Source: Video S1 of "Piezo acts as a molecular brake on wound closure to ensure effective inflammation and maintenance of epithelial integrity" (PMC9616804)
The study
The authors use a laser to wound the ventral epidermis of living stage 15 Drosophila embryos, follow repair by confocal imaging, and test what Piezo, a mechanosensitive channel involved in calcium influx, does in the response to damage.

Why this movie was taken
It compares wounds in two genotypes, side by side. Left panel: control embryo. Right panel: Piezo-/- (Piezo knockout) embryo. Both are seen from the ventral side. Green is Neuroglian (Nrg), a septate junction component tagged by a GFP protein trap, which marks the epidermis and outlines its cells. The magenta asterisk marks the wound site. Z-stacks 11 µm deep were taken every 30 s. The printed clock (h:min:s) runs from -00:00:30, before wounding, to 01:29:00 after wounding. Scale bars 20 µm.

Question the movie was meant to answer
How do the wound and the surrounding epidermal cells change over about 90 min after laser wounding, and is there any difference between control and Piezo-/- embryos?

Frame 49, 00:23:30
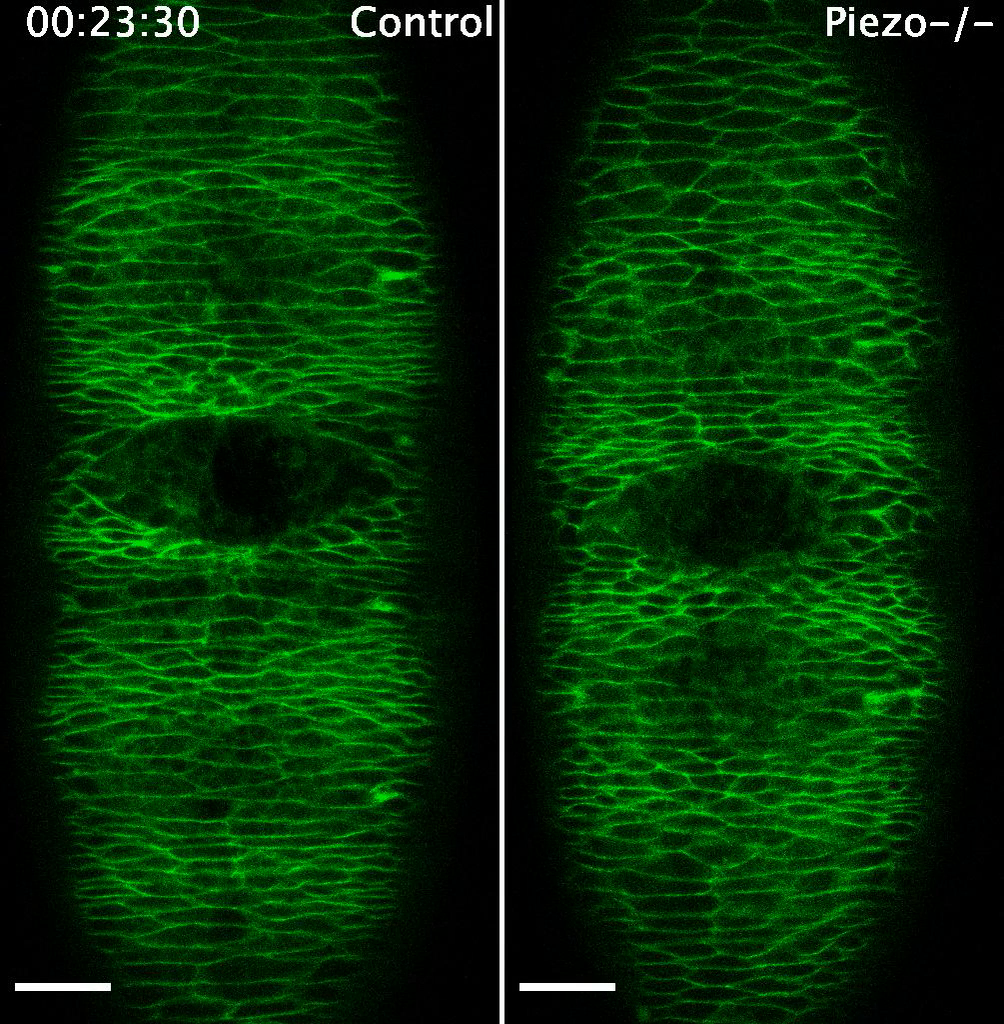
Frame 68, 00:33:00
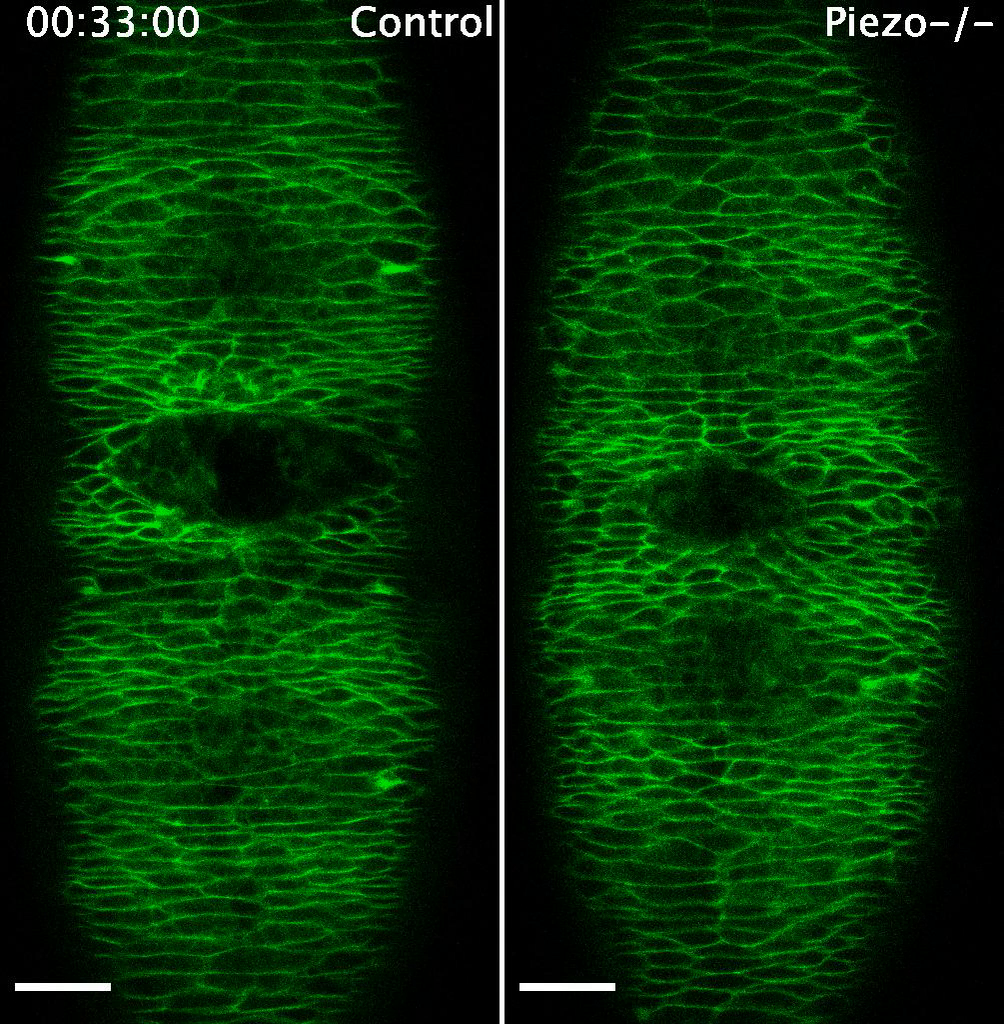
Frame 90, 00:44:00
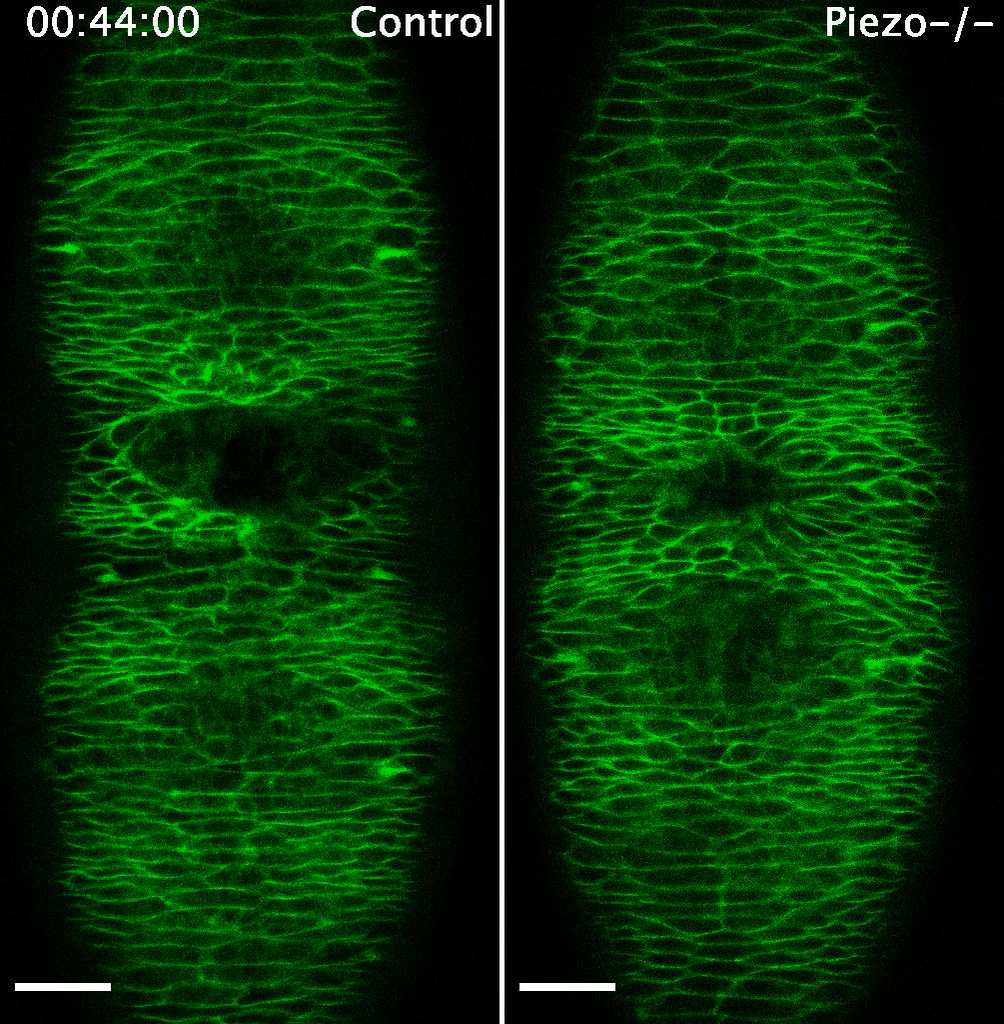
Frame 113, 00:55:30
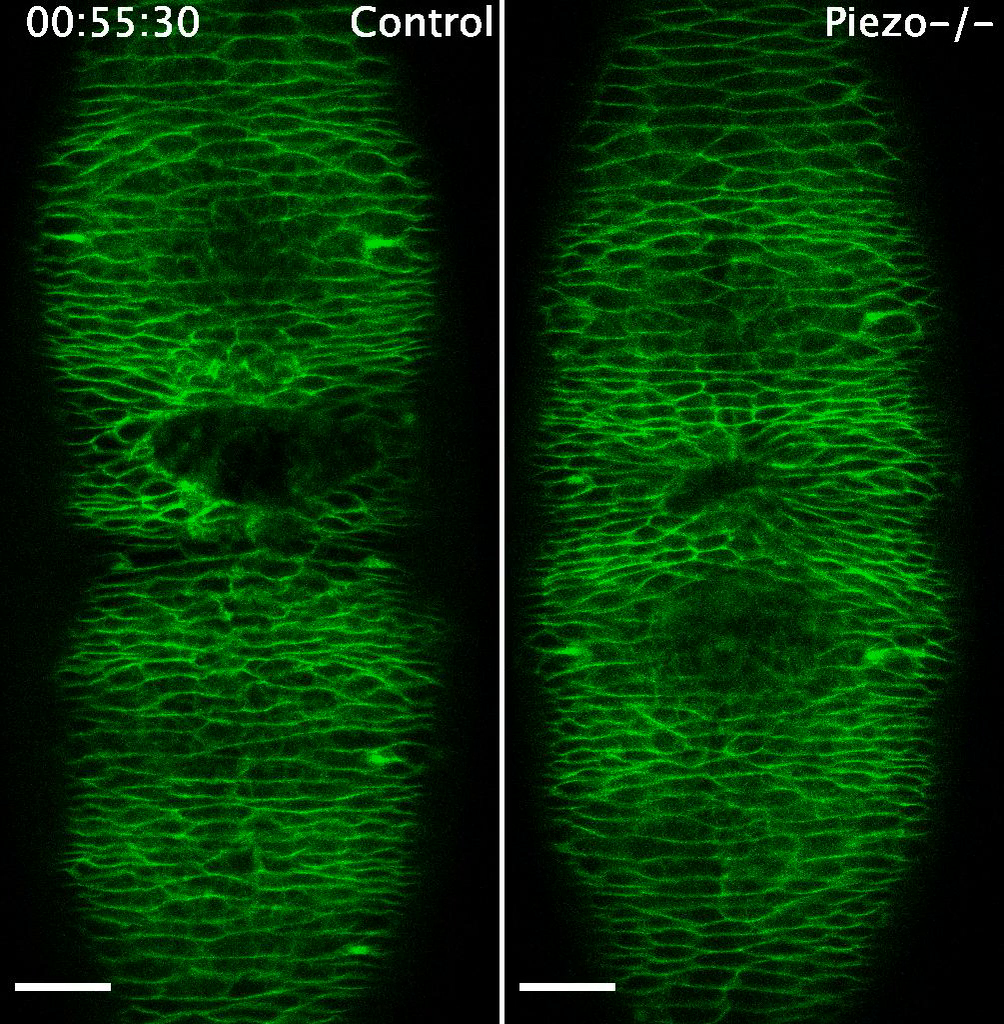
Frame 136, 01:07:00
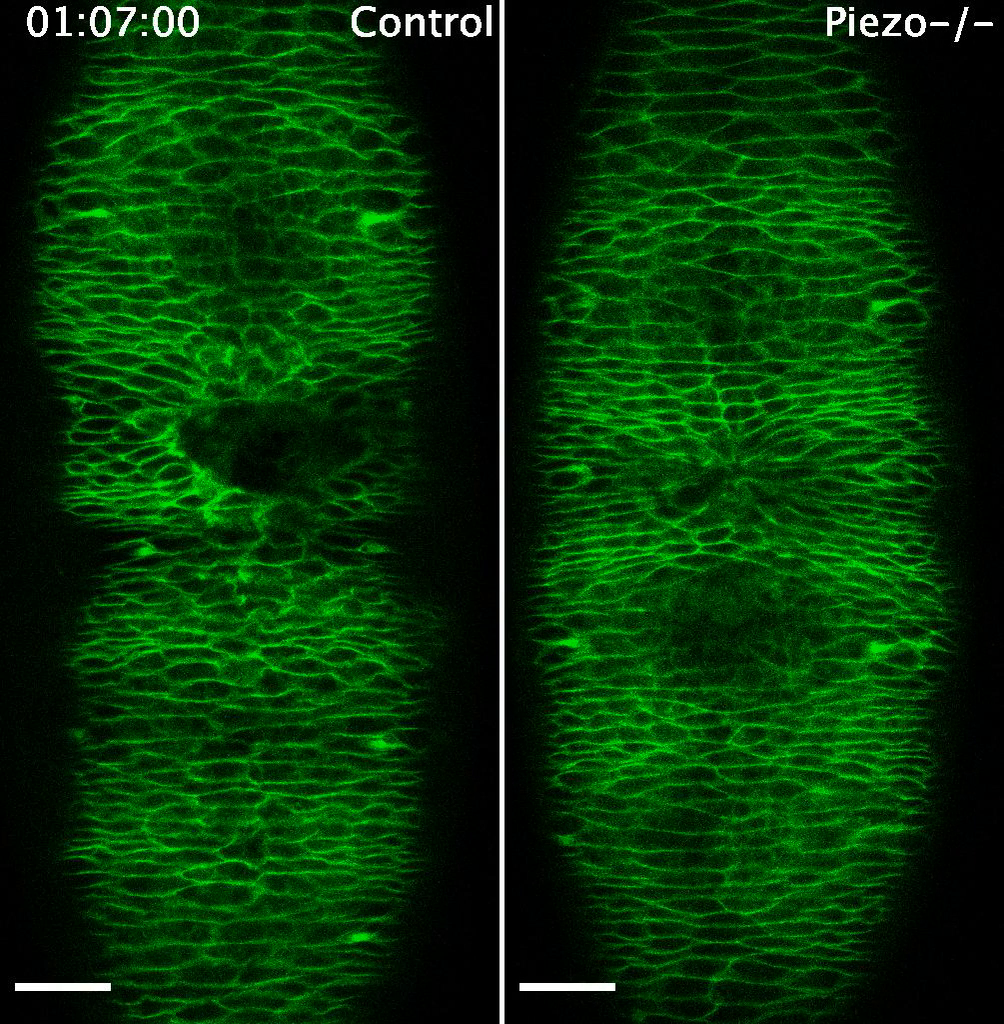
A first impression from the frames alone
One flank of the control sheet slides toward the midline by about 20 µm while the opposite flank stays put, even one segment behind the wound. In the frames, a strongly marked spot on the fast-closing flank, just posterior to the wound, can be followed from about 23 min to the end. It moves medially at a fairly steady pace, by about 20-23 µm by eye. Its partner on the opposite flank moves only a few micrometres, and the midline strand between them shifts by an intermediate amount. The spots beside the wound show the same asymmetry late in the movie. Geometry says that rolling about the long axis should shift the midline most in projection and both flanks similarly. Motion that falls steadily from one flank to the other instead suggests a lateral shift or roll plus real circumferential convergence. Inference: the control wound closes partly because one side of the sheet is carried across, and this reaches beyond the rim. The notes describe unequal corners but not this wider tissue movement, which starts before the late fast phase.

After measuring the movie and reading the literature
Body rolling makes wound closure look one-sided
In one control fly embryo, one side of the skin seems to slide across while the other stands still, mostly because the whole visible surface turns about the body's long axis while the skin on both sides draws in toward the midline.

What could not be tested comes first: there are no z-stacks and no unwounded embryo, so the depth profile, the source of the turning and the developmental baseline are unknown. The account below concerns one control embryo.

The observation is real. One bright Nrg spot on the left flank, a segment behind the wound, moves 23 µm toward the midline between 23 and 89 min; its one right partner ends 2 µm from its start. Optical flow reproduces three of three tracked spots within about 2 px.

If the wound were pulling one flank across, motion should fade with distance. Instead the central tissue shifts right in 10 of 10 bands along the body, by 11-14 µm, while the embryo's outline stays within 1.7 µm in the 8 bands where it can be measured. A left spot two segments back emerges from the edge of view and travels as fast as the first. Tissue is turning beneath a stationary outline. I infer a roll of the body; epidermis slipping over deeper tissue was not excluded, and the macrophage layer gave a mixed answer.

Turning alone is not enough: the displacement also falls from left to right, and adding circumferential shortening cuts the error from 3.6-10.4 to 0.8-2.1 µm over bands y 220-860. Both flanks shorten in 10 of 10 bands, whatever body radius is assumed. Turning and shortening add on the left and nearly cancel on the right.

So the first reader's 'roll plus convergence' holds, while the inference of a sheet carried from one side is not needed for most of the motion. It is not excluded close to the wound: in both wound-level bands the left shortens more (0.48 versus 0.39, 0.66 versus 0.48), although elsewhere the right often exceeds the left, and the ranking changes with assumed radius.

The second control only partly repeats this. Its tissue moves the other way by 5-14 µm, but 3-6 µm of that is drift of the whole outline, and front and back move out of step. Neither of two Piezo-deficient embryos shows a comparable shift, though both wander by a few micrometres.

The source paper's Figures 1-4, S1 and S2 and the Methods passages read contain no roll or side asymmetry. Its hand-traced areas do not use displacement, but image-frame cell or corner paths from this movie would be misleading. Razzell et al. already report cell stretching and rearrangement up to eight rows back.

One lead remains: both controls narrow far from the wound, the two Piezo-deficient embryos hardly do. With two against two, it is not a result.

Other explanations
1. One flank genuinely carried across, helping closure: about 0.15 as a local contribution next to the wound. For: left strain larger in 2 of 2 wound-level bands; midline next to the wound shifts +39 px against +19-20 px far behind in frames 49-136. Against: far anterior midline also +27 px then; in 136-180 the shift is 38-50 px at nearly every level; both flanks shorten in 10 of 10 bands. It is not the main cause of the image-frame asymmetry, but is not excluded. 2. Sideways stage or mounting drift: about 0.03 in the main control (outline fixed in 8 of 8 usable bands), but a real part of the mmc4 control's motion. 3. Pure rigid roll without strain: about 0.02. 4. Spot switching or truncation at the 11 µm depth limit: about 0.05 as main cause; interior flow gives the same field, though right spots near the margin may be affected. 5. Far-field convergence is developmental rather than wound-driven: open, untested; compatible with the favoured account.

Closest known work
PMC3994776 (Razzell et al. 2014; opened, passages): ventral embryonic wounds, cells several rows back stretch, rearrangements up to eight rows back. Same: deformation beyond the rim. Differs: no roll, one-sided motion or segment-scale convergence in passages read. PMC9616804 (source; opened): no roll or asymmetry. PMC9148979 (abstract opening only): DV cell elongation in dorsal closure, an untested lead. Two searches found no direct report of embryos turning while imaged; that they can is general knowledge. What is left as new: only the tentative control-versus-Piezo difference in far-field convergence.

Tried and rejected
My first draft said the still side moved in at least as much and that the second control mirrored this equally: narrowed, because per-side strain depends on band and radius and is left-larger beside the wound, and in the mmc4 control right exceeds left in 4 of 10 bands and 3 of 6 strips. mmc4 control: outline itself drifts -2.6 to -5.6 µm while tissue moves -5.0 to -13.8 µm, and AP-band speeds correlate poorly front to back (down to -0.05), so it is drift plus posterior turning, not a clean roll. Piezo embryos are not motionless: over frames 3-180 Piezo-/- bands shift -1.8 to -6.8 µm, all 6 leftward, and RNAi -4.1 to +1.0 µm; single bands in 49-180 reach -4.6, +7.6 (dark patch, unreliable) and -6.7 µm. Automatic wound segmentation leaked after frame 49; wound corners were read by eye from a grid (about +175 px left, -60 px right, blurry right rim) and carry no weight. Blob tracks of the second-segment and wound-side left spots before about frame 125 jump between structures; only 136-180 used. Macrophage test inconclusive.

